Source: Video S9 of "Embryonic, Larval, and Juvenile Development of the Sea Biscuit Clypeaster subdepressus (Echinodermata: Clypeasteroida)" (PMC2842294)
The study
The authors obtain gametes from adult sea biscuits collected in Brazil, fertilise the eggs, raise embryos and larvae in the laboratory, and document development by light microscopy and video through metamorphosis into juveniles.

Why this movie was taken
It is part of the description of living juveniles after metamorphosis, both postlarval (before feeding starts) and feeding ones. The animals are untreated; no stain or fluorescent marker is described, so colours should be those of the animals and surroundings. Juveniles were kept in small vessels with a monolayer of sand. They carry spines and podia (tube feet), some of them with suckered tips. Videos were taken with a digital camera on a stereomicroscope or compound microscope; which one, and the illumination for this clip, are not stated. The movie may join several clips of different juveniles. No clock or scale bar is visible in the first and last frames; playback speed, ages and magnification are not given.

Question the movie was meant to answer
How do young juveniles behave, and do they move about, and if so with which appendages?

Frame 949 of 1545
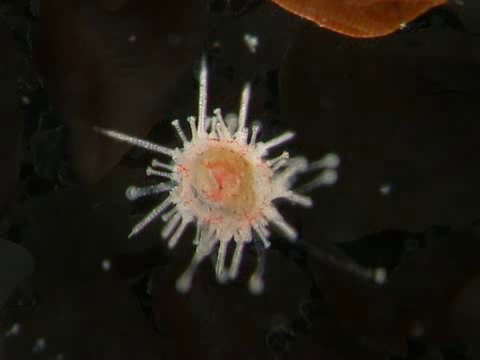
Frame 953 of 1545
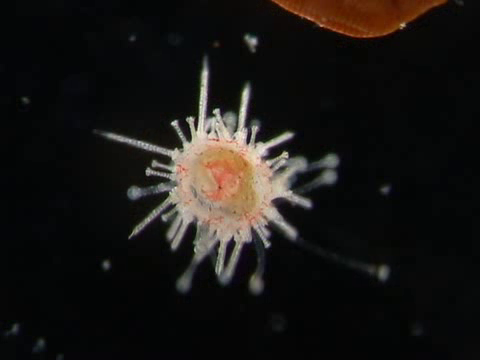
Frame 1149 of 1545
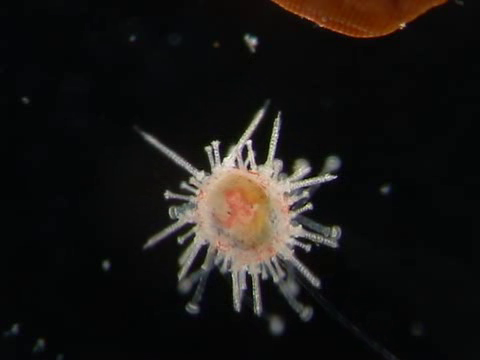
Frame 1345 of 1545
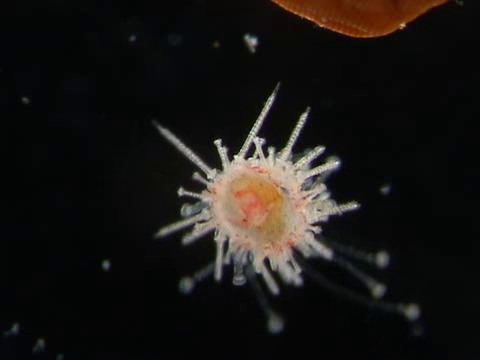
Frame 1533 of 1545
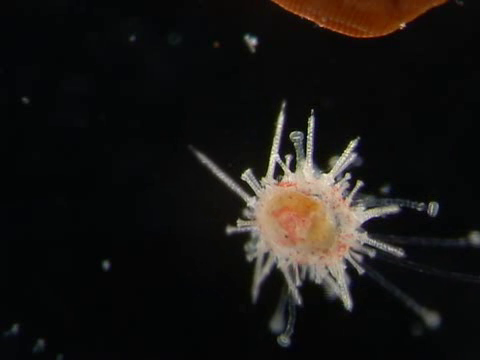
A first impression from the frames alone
A few podia stay anchored at one spot for hundreds of frames while the body moves around them. Compared across the contact sheets, a blurred tip on the lower-left flank sits at essentially the same floor position in every sampled frame from 949 to 1457, and is gone by 1501. One on the upper right holds from 949 to about 1345. One below the body holds from about 1149 to the end. Over the same period the body moves away from the fragment, back toward it and then sideways, and other podia appear, extend and vanish between samples. This suggests two classes of podial contact: long-lived tethers and short-lived steppers or searchers. My notes described staggered release, but not such long dwell on single spots. Podial adhesion and its active release are established for echinoids; two dwell-time classes in a newly metamorphosed juvenile is my inference. Sparse sampling could hide a release followed by re-planting at the same place.

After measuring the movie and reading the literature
Some tube feet stay planted while body moves
In one young sea biscuit on a bare floor, six tube feet each stayed at one spot for more than about 120 to 500 video frames while the body shifted, but no hold was seen from start to end, so two separate kinds of contact are not shown.

Two tests that the interpretation needs could not be made. No hold was seen from start to end (0 of 6), so the distribution of holding times is unknown; and no load or contact was measured from below. What follows is about one juvenile sea biscuit in one shot.

The observation is right. Six tube-foot tips, picked because they looked still, all keep their place while the body moves (6 of 6). The floor does not drift and the shot is continuous. The clearest, at the lower left, stays within 2 by 4 pixels for at least 507 frames while the body wanders through 79 pixels; it lets go between frames 1462 and 1465 and shortens. One at the upper right holds about 400 frames, though a spine partly hides its end. One below holds at least 396 frames, with a second foot beside it after 1440. Three others hold at least about 123 to 159 frames, during which the body moved only 24-26 pixels. The body centre never keeps inside a 4-pixel box for more than 57 frames.

The interpretation is only partly supported. Long anchoring is seen, and one foot of a neighbouring pair released alone. Two classes are not shown. The six lower bounds do fall into two groups with a gap between, which favours the first reader, but all are cut off by the start or end of the shot. Against two kinds of feet, both feet whose landing could be followed searched first and then held (2 of 2). Sharp focus is only a hint that a tip is off the floor, since ranges overlap and a blurred tip also moved.

I read this as ordinary temporary attachment during slow walking. Net travel was only 86 pixels, so long holds are no surprise. I do not claim a regular step cycle: of four followed releases, only one foot was trailing at nearly its greatest distance from the body, and three were near their smallest. What triggers release is untested.

The paper says type II podia appear to drive locomotion and cites this movie and Fig 15H, the only figure I opened; Figs 11, 13 and 14, on podial form, were not opened. The nearest opened paper outside the source describes temporary attachment and release within seconds in an adult urchin. What remains new is a set of minimum holding times for six podia of one juvenile. No other movie opened gave a usable repeat (0 of 3). Interest is low.

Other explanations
1. Two dwell classes (tethers and steppers): 0.1. Missing test stated first: a dwell histogram of complete holds cannot be made, because 0 of 6 are complete. For: the lower bounds fall in two groups, about 123-159 (E, B, R2) and about 396-507 (G, D, A), with nothing between. Against: R2 was still planted at the end and E and B were already planted at the start, so the gap may be censoring; n=6, hand-chosen; and 2 of 2 followed feet did both searching and holding.
2. Replanting or swapping of feet at one spot: <0.05 for A, B, D and E (0 of 4 tracks with a step above 2.2 px, sampled every 3 frames); about 0.1 for G after 1440, where a second podium lies alongside. A change inside 3 frames cannot be excluded.
3. Debris or floor spots: <0.02. A, B and E are seen to leave with their stalks. Two faint fixed floor spots are much dimmer.
4. Repeated or spliced frames: excluded.
5. Snagging or a mucus thread: 0.05; contact was not seen from below.

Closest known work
Nearest opened: PMC7037938 (passages): adult Paracentrotus attach temporarily by tube feet during locomotion and release within seconds. Same in kind; different species and age, no per-foot holding times in the passages read. Source paper PMC2842294 (passages): same animal; locomotion by podia, holds not measured. PMC10323246 (passages): adult urchin coordination and tenacity, not holding time. PMC6972954 (passages): juvenile Hemicentrotus creeping on primary podia, not timed per podium in the passages read. PMC11234643 and PMC4857396: search abstracts only. What is left as new is only lower-bound holding times, in frames, for six podia of one juvenile sea biscuit. Searches found nothing closer in open papers; older classic work on echinoid podia may not be indexed there.

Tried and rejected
Automatic dwell histogram: contaminated by spines and body texture. Focus as a sign of contact (median 0.256 in 7 hand-picked free tips against 0.205 in 18 measurements of 6 planted tips): ranges overlap, measurements are not independent, and moving tip M was also blurred, so the earlier statement that sharp tips are off the floor is kept only as a hint. Footprint at A: none visible (4.9 against 5.2 surround); does not exclude a transparent one; E and B sites not usable. Landing of G near a pre-existing faint floor spot: single coincidence. Stretch threshold as a common release rule: not supported (1 of 4 near maximum). Not run, no calls left: opening Figs 11, 13, 14; tracking every podium.

